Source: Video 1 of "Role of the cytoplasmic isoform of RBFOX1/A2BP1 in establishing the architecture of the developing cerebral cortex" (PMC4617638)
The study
The authors introduce plasmids into ventricular zone progenitor cells of embryonic mouse cortex by in utero electroporation, knock down Rbfox1-iso2 by RNAi, and examine the development of the excitatory neurons these progenitors produce.

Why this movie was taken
It is the control for a companion knockdown movie. Cortices of ICR mouse embryos were electroporated at E14.5 with pCAG-EGFP plus the pSuper control vector, with no knockdown. Coronal slices were cut at E16.5 and imaged live by confocal microscopy. Green is EGFP, filling electroporated cells and their progeny; other cells are unlabelled. It is a single panel covering the region from the upper intermediate zone (IZ) to the lower cortical plate (CP); the zones and slice orientation are not marked in the frames. The imaging period is given as about 24 h; the frame interval is not stated, and no clock or scale bar is visible in the first and last frames.

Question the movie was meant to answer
How do control neurons behave around the IZ-CP boundary over time, in position, shape and movement?

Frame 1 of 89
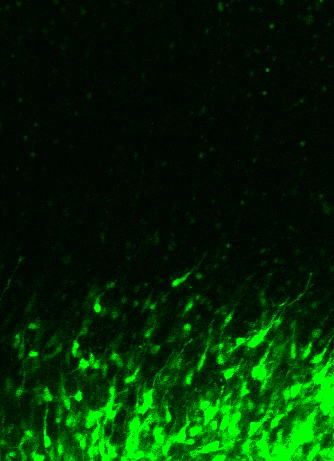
Excitatory neurons born from ventricular zone progenitors are partway through their climb to the cortical plate. Progenitors electroporated at E14.5 passed EGFP to their daughters, so two days later the labelled cells are mostly a cohort born at about the same time, destined largely for the upper layers. In the developing mouse cortex, such neurons are first multipolar in the intermediate zone, then become bipolar: a leading process grows toward the pia along radial glia, and microtubules and actomyosin pull the nucleus after it in steps. With the empty pSuper vector, Rbfox1-iso2 should be intact, so this slice sets the normal pace and shape against which knockdown is judged.

At the start, most of the cohort is still crowded at one side, presumably the upper intermediate zone, while the region beyond, probably the cortical plate, holds mainly faint specks; its own cells are unlabelled, so it is not empty. Many neurons near the front already have a spindle-shaped soma with one leading process aimed into that region, some long and one forked, as expected of locomoting cells. Others look rounded or irregular and may be multipolar, or bipolar cells seen end-on. A few have moved ahead of the crowd. Movement itself cannot be judged yet.

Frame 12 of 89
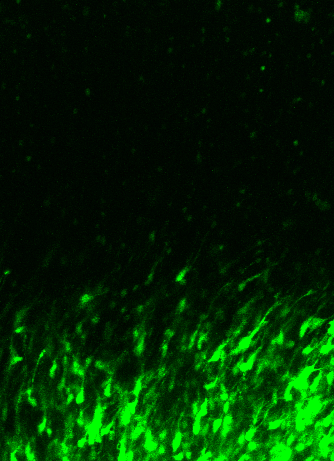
The neurons have started to move, but each to its own rhythm. One faintly labelled bipolar cell near the front appears to climb a few soma lengths by about frame 5, then holds position through frame 12 with its leading process still pointing toward the presumed cortical plate. This advance-and-pause pattern fits saltatory locomotion, in which dynein and actomyosin are thought to bring the nucleus forward in bursts along a process already laid down.

Others probe without travelling. Another neuron at the front shows a long pia-directed leading process in frames 3–7 that then fades, while its soma hardly advances; the process may have retracted or left the focal plane. The large bright neuron with the forked process soon shows one smoother main shaft, perhaps after losing a branch, yet its soma gains no ground. The foremost bright neuron barely moves either.

The presumed plate's faint specks shift slightly sideways too, so small lateral shifts are slice drift. Most of the cohort remains behind the boundary, with more processes directed across it.

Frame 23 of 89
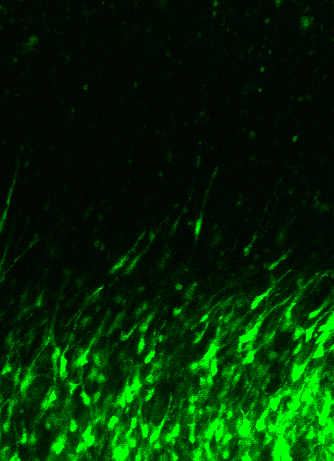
The leading neurons have now switched from laying down processes to moving their cell bodies into the presumed cortical plate. The foremost neuron, which I described as barely moving, shows the sequence clearly: its soma holds still to about frame 17 while its leading process lengthens toward the pia, then the soma slims and advances about three soma lengths by frame 23, keeping a long process ahead. That order fits a two-step cycle, with process extension first and then nuclear translocation by dynein and actomyosin, though neither the nucleus nor the motors are labelled.

The neuron whose long process had faded regrows one toward the pia by frames 18–20 and then begins to climb. It had shown a leading process before, so it was probably resuming locomotion after a pause rather than turning bipolar for the first time. A third, lying obliquely, shortens, realigns with its neighbours and then advances, possibly after gaining a grip on radial glia. Long processes also reach in from neurons at one side of the imaged field.

The large bright neuron still gains little ground while a slimmer one advances ahead of it, so entry remains cell by cell, with most of the cohort behind.

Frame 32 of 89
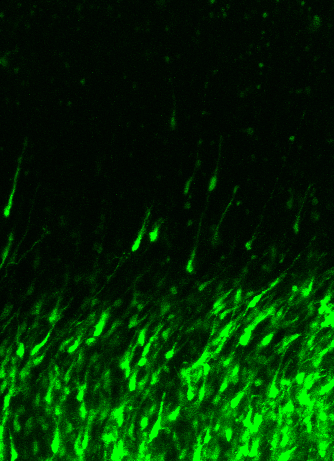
More neurons are now crossing into the presumed cortical plate, and their staggered steps strengthen the case for saltatory locomotion. The bright leading neuron keeps climbing, its soma stretching thin around frames 28–29 and becoming compact again, farther ahead, by frames 30–31. Beyond it a dimmer neuron with a pia-directed process becomes visible from about frame 24 and climbs slowly; it probably rose into focus, and it now leads. Two neighbours that started nearly level take turns: one surges ahead by frame 27, then stalls with a rounder soma and shorter leading process, while the other waits until about frame 29 before drawing alongside. Since they share much the same tissue, the timing is probably set within each cell.

A neuron emerging at the boundary shows two leading branches in frames 26–28, and one of them fades by frame 30. The other lies in line with the trailing process of the bright neuron ahead, so the long straight strand seen by frame 32 probably belongs partly to that cell. The two may share a path, perhaps a radial glial fibre; its own soma stays near the boundary.

The large bright neuron grows smoother but still does not advance. The crowd behind remains dense.

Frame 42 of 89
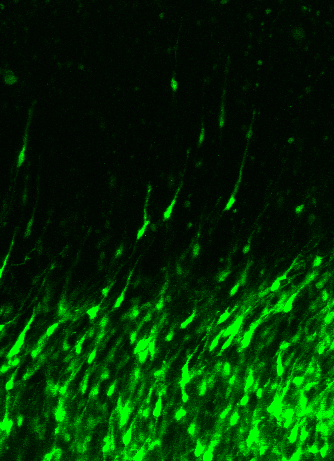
The lead neurons are now cycling repeatedly through pause and advance, carrying them deeper into the presumed cortical plate while the scattered specks around them hardly shift. The dimmer neuron that now leads stays nearly still to about frame 36, then climbs more than two soma lengths, its soma brighter and compact by frame 42. The bright neuron behind it, the earlier leader, holds until frame 35 before advancing with a slender soma. Such staggered bursts again fit nuclear translocation timed within each cell.

A short-process, rounded neuron shows that a stall is reversible: it regrows a long pia-directed process by frames 37–39, then moves ahead of its neighbour, whose own process becomes bent or branched as it lags. The rounding was probably a resting phase rather than arrest. At one side the reverse happens: a spindle-shaped neuron that was climbing stops around frame 37 and by frame 42 has lost its visible process and rounded up.

Behind the boundary, a tangle of short, irregular processes resolves into elongated, aligned neurons. One bright cell there keeps a few stubby branches but by frame 42 points a thin process toward the plate, perhaps becoming bipolar. The neuron that had just emerged at the boundary advances only slightly and dims, probably leaving focus.

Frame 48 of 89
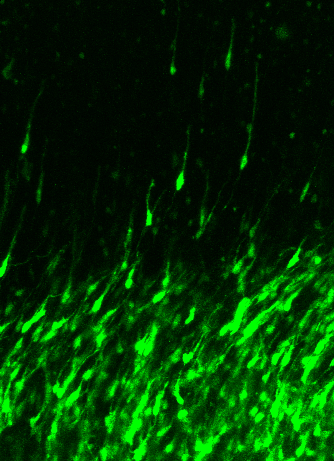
The neurons inside the presumed cortical plate are still stepping out of phase, and the order is changing. The foremost cell slows almost to a stop by about frame 46 behind a long leading process, while its neighbour climbs steadily with a slender soma and draws slightly ahead. Another advances quickly to frame 45, then slows, leaving a thin trailing process. The neuron with the forked leading tip jumps once and stalls, perhaps because its branches have not resolved into one path.

The neuron that had climbed as a spindle and then rounded up stays still to about frame 44; from frame 45 it puts out a pia-directed process again, elongates and moves on. Rounding here was a rest between steps, so a rounded cell in the plate need not have finished migrating.

Behind the boundary, the bright cell I thought might be becoming bipolar now separates into two somata joined by a thin strand, the upper one climbing. It was more likely two overlapping neurons, one leaving the other behind. Entry thus continues cell by cell from a still-crowded reserve.

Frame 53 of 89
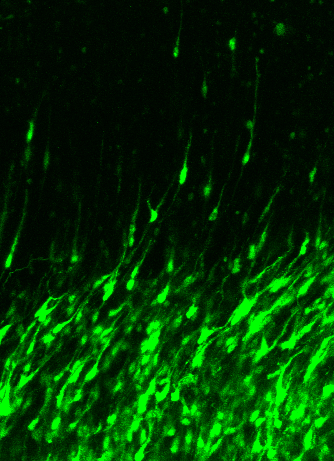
The lead neurons keep alternating between steps, and one now shows the whole cycle within a few frames. Its soma surges forward along its long leading process by frame 49, slows, then by frames 52–53 becomes compact with a short or out-of-focus leading process and a faint trailing one. Its neighbour holds until about frame 50 and climbs as the first one rests. The stalled neuron lower down, whose process already reaches far toward the pia, barely gains ground, so a long process alone does not trigger a somal step.

The fork-tipped neuron's soma now sits at a branch point: the original arm has shortened while the other looks stronger. It is probably choosing a new path, although a neighbour's trailing process may overlap.

Behind the boundary, the large bright body loses its two-lobed look and becomes a spindle with branched leading processes. A deeper neuron extends a long, side-branched process, probably exploring before it migrates.

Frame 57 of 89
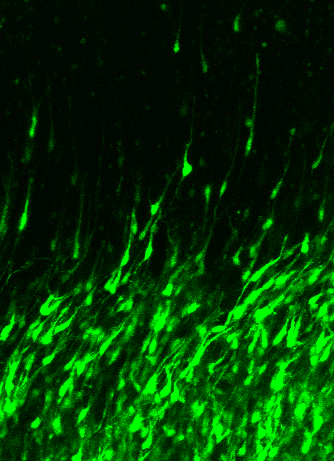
Leading-process growth and somal movement separate clearly in one neuron well inside the presumed cortical plate: its soma slows and rounds up by frame 57 while its process lengthens and thins toward the pia. It is probably preparing its next step. Farther ahead, the neuron with the far-reaching process stays put to about frame 56 and only then begins to advance, ending a long rest, while a neighbour draws level with a stationary cell by frame 56 and then passes it. The fork-tipped neuron keeps mostly one arm, the other reduced to a stub, yet its soma moves little.

At the boundary, an elongated soma separates from the bright spindle by frame 55 and climbs, trailing a thin process. The branches I assigned to one cell were probably at least two overlapping neurons. Just behind, another soma slides around a bend along the same route, with a third lined up below; they may share a radial glial fibre or bundle, which is unlabelled. Deeper, rounded cells show more parallel, pia-directed processes, so the reserve is still polarising.

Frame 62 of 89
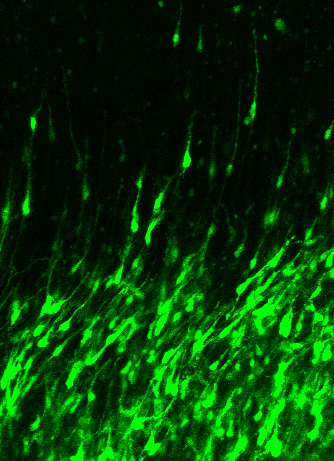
Neurons are still entering and climbing the presumed cortical plate, while the fork-tipped neuron shows that branch loss alone does not release a soma at once. Its remaining stub disappears and its cell body lengthens into the surviving arm, but the soma only creeps, gaining well under one soma length by frame 62, no faster than while both arms were present. Settling on a single leading process may still be needed for the next step, but here no burst follows. A follower meanwhile bends sharply as it climbs and closes up just behind it.

Its neighbours differ in pace. A dim neuron climbs steadily for several soma lengths, and a brighter one pulls its soma up a long process and becomes compact by frame 61. Farther ahead, another slides past a nearly stationary rounded cell while its process tip advances too, so it is extending and translocating together. The neuron I thought was preparing a step gains only a little ground; its soma tapers into a thicker process base, perhaps an early sign of somal movement.

At the boundary, neurons lined up along the oblique route separate, one pulling clear by frame 61. Deeper, a bulky neuron now shows a pia-directed process, though overlap is possible.

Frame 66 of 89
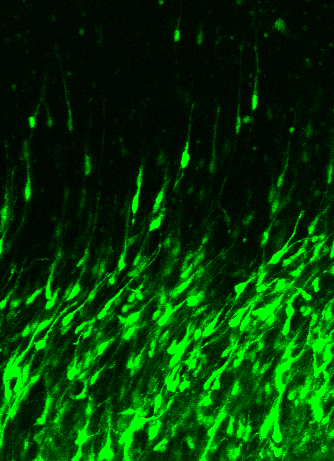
Two dim neurons in the presumed cortical plate are now making the longest climbs, with different timing. One rises steadily for several soma lengths while its leading-process tip moves pia-ward too, so its soma and process advance together. The other climbs fastest around frames 63–64, then slows, its tip gaining less than its soma; it is mostly drawing the cell body up an existing process. The neuron beside the rounded, stationary cell pulls clear of it, whereas a bright neuron with long leading and trailing processes simply rests.

At the boundary, the front neuron on the oblique route extends a long process that turns toward the pia while its soma hardly advances; the cell behind it rounds up. Deeper, a plump neuron slims and shows a swelling ahead of its soma by frame 64. In other migrating cortical neurons, such a dilation precedes nuclear movement, but here overlap with another cell is possible.

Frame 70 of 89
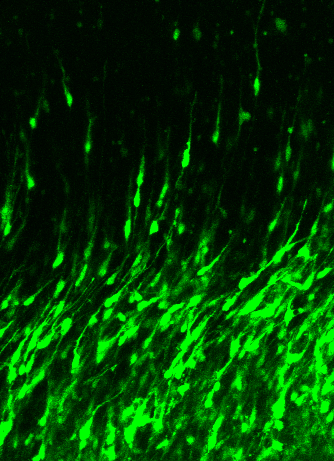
Several neurons now make somal steps together, and two show different relations between process and soma. One dim neuron in the presumed cortical plate advances its leading tip and soma at much the same pace, so process growth keeps up with the moving cell body. Another climbs a couple of soma lengths, mostly late, while its tip stays nearly fixed; its process shortens and its soma becomes compact, as expected when a nucleus is drawn up an established process. The bright neuron with long leading and trailing processes still rests.

At the boundary, a neuron that was climbing from the crowd clears it steadily, while another moves quickly at first and then slows. On the oblique route, the rounded cell creeps forward and a third closes up behind it, consistent with a shared path.

Deeper, one neuron leaves a tight cluster, its soma stretching forward and drawing out a thin trailing strand by frame 70 while its companions lag. Neurons are therefore still being released individually from the reserve.

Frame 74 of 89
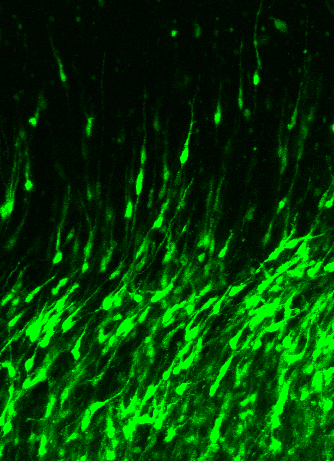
Somal translocation now comes in sharp bursts near the IZ–CP boundary. One neuron there pulls its cell body forward along an existing process, mostly between frames 70 and 71, while the process tip hardly advances; it then nearly stops. On the oblique route, the second cell, which had only crept forward, jumps between frames 71 and 72, then closes on the front neuron by frame 74, while the third follows slowly. Following the same line while stepping at different times suggests a shared guide with cell-by-cell timing.

The front neuron's long pia-directed process disappears or shortens greatly, while a sideways one becomes prominent. Its turn was probably provisional, unless overlapping cells exchanged places in focus.

In the presumed cortical plate, a slender neuron slides past a rounded cell and separates from it by frame 74, while the bright neuron with long processes still rests. Two somata in line merge visually, then separate, both farther pia-ward, so they probably only overlapped.

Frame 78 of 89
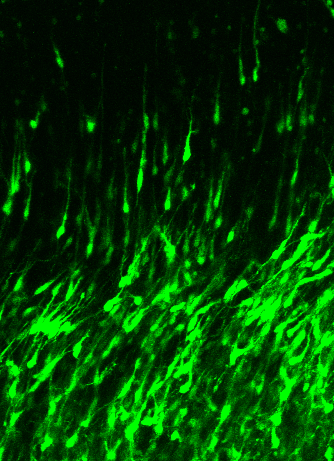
The neurons keep separating into those rebuilding a leading process and those moving a soma. In the presumed cortical plate, one compact, nearly stationary cell regrows a long pia-directed process by frame 78, probably preparing its next step. A slender neuron climbs steadily and draws level with a resting neighbour, while another makes a modest step, mostly by frame 76, then slows as a compact soma.

Deep in the crowd, an elongated neuron pulls its soma forward fastest between frames 74 and 76 and leaves a thin, beaded trailing strand that lags in place. It then slows as its front broadens into what look like two arms, so it may be choosing a new path, unless a neighbour overlaps.

On the oblique route, a follower advances by frame 76 and closes on the cell ahead, which barely moves; by frame 78 they lie almost side by side. A shared path therefore does not impose a common pace or strict single file.

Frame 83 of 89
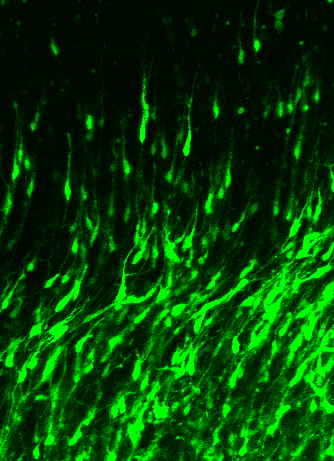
The neurons at the boundary are loosening from one another and committing to leading processes, while those in the presumed cortical plate keep stepping independently. In a tight, overlapping group just behind the boundary, somata draw apart by about frame 81, and one spindle clears the group along its own pia-directed path by frame 83. Beside it, a bright neuron holds still as its process toward the pia becomes more prominent, with short side twigs; around frames 82–83 its soma tapers into the base of that process, perhaps the start of nuclear movement. A thick sideways arm at the same junction may be a competing branch, but it could belong to a neighbouring cell.

In the plate, one bright neuron climbs steadily for several soma lengths, while a similar one with a long leading process nearby scarcely moves. Another creeps until frame 80, then speeds up, its soma gaining on its process tip. Farther ahead, one of two neighbours climbs past the other and becomes compact. This again favours timing set within each cell.

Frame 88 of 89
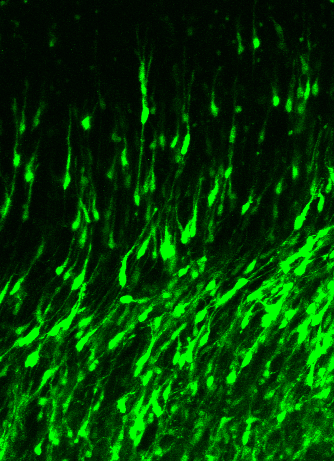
The neurons are still drawing cell bodies along existing processes and coming apart as they do. The bright boundary neuron whose soma was tapering has now moved a short way up its pia-directed process, by frames 86–87 leaving behind a compact soma that keeps the sideways arm. That arm therefore probably belonged to this overlapping neighbour rather than being a competing branch. Nearby, a large bright body with several short processes has a side arm that thickens in frame 87 and is gone in frame 88, when a compact soma lies beside a neighbouring spindle. The large body is probably several overlapping neurons, one of them just released.

Just behind the boundary, a long oblique profile separates into an upper spindle and a lagging soma around frame 86. The spindle's rear advances while its front hardly moves, as expected if the nucleus is pulled forward. Deeper, a bulky profile lengthens by frame 87, and a slender neuron clears a lagging soma by frame 88.

In the presumed plate, one neuron climbs steadily past slower neighbours, gaining two or three soma lengths, while a bright neuron nearby rests. The bright neuron that had been climbing slows, and its profile divides into a compact soma with another body in line ahead and several thin diverging tips, more likely overlapping neurons than one branching process. Even this late, many cells remain behind, so control migration is continuing rather than complete.

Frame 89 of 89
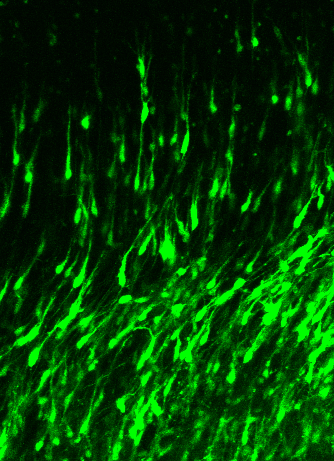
The neurons are still translocating one by one as the recording ends, so this control cohort has not finished entering the presumed cortical plate. At the boundary, two overlapping somata come apart in this single interval: one spindle advances about half to one soma length along its pia-directed process, while a dimmer companion stays behind with its own bent process. A step this abrupt fits a burst of nuclear translocation, although the overlap leaves it unclear which of the two somata moved. A neuron farther into the plate also moves up, whereas the large bright boundary body, bristling with several short processes, still holds its place.

Deeper, one neuron's leading process now seems to arch sideways toward a neighbour's instead of running straight toward the pia. It may be exploring a different route, but two overlapping processes could look the same.

Over the movie, control neurons become elongated, cross individually and climb in pauses and steps. That is the behaviour for the knockdown to be compared with; Rbfox1-iso2's role cannot be judged here alone.

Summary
Excitatory neurons climb from the intermediate zone into the cortical plate by extending a leading process toward the pia and then drawing the soma up it, a step thought to use dynein and actomyosin (unlabelled here). If 89 frames span about 24 h, each interval is roughly 16 min.

At frame 1, the EGFP-labelled cohort is crowded behind the presumed boundary, with many irregular or rounded cells and only a few bipolar ones in front. By frame 23 (about 6 h), leading neurons have lengthened their processes and begun moving somata. By frame 42 (about 11 h), roughly eight well-labelled neurons are inside the presumed plate, alternating rests and advances. From frames 48 to 74 (about 13–20 h), more cross, while cells behind become elongated and aligned, and overlapping somata separate. At frame 89, about 40 occupy the plate at different depths and the share of EGFP signal there has risen from about 2% to 25%, but many neurons remain behind. Some newcomers may have entered focus or brightened rather than migrated in, since total signal rises by about half. The slice also stretches: specks far out in the plate drift pia-ward by two or three soma lengths, mostly after frame 40, while those near the boundary hardly move. Part of the outermost neurons' slow late climb is therefore passive; the rapid steps are not.

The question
The movie answers this partly. Control neurons progressively shift from behind the IZ–CP boundary into the presumed plate (compare frames 1, 42, 62 and 89). Those crossing are mainly spindle-shaped, with one dominant pia-directed process, and they move individually in pauses and steps (frames 17–23, 35–42, 70–74). Behind the boundary, irregular cells give way to more elongated, aligned ones, consistent with multipolar-to-bipolar conversion, although single conversions are uncertain in the crowd. The unmarked zones, lack of scale and unstated interval prevent absolute speeds, and crossing efficiency cannot be measured without tracking. In the companion knockdown movie, which starts with a similarly empty plate, the same count ends at about six neurons. That fits impaired entry, but it is one slice against one, with unmatched labelling.

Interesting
1. Neurons near and behind the boundary lean about 25–30° from the radial direction, whereas those in the plate run within about 10° of it by the late frames (62, 74, 89). They may follow bending radial glia or reorient at entry. The companion slice shows a similar change of angle, so it is not peculiar to this one; its cause is uncertain, and slice geometry could contribute. Label radial glia and track neurons in three dimensions.

2. Nearby neurons step out of phase, and stalled or rounded ones can resume. One climbed as a spindle, rounded up, then regrew its process and moved on (frames 29–50). Timing may be set within each cell, perhaps by centrosome–nucleus coupling or calcium. I am fairly confident of the asynchrony, not its cause. Image centrosome, nucleus and calcium together in sparsely labelled cells, and test whether neighbours' steps correlate.

3. A fork-tipped neuron lost one arm and its soma lengthened into the other, yet it went on creeping at the same slow pace (frames 48–70). Settling on one leading process may be necessary for a somal step, but in this cell it was not enough to trigger one quickly. Confidence is low: this is one example, and overlap is possible. Quantify branch loss against step onset in many cells, then trigger or prevent branch retraction locally, for example with photoactivatable Rac1 or RhoA.

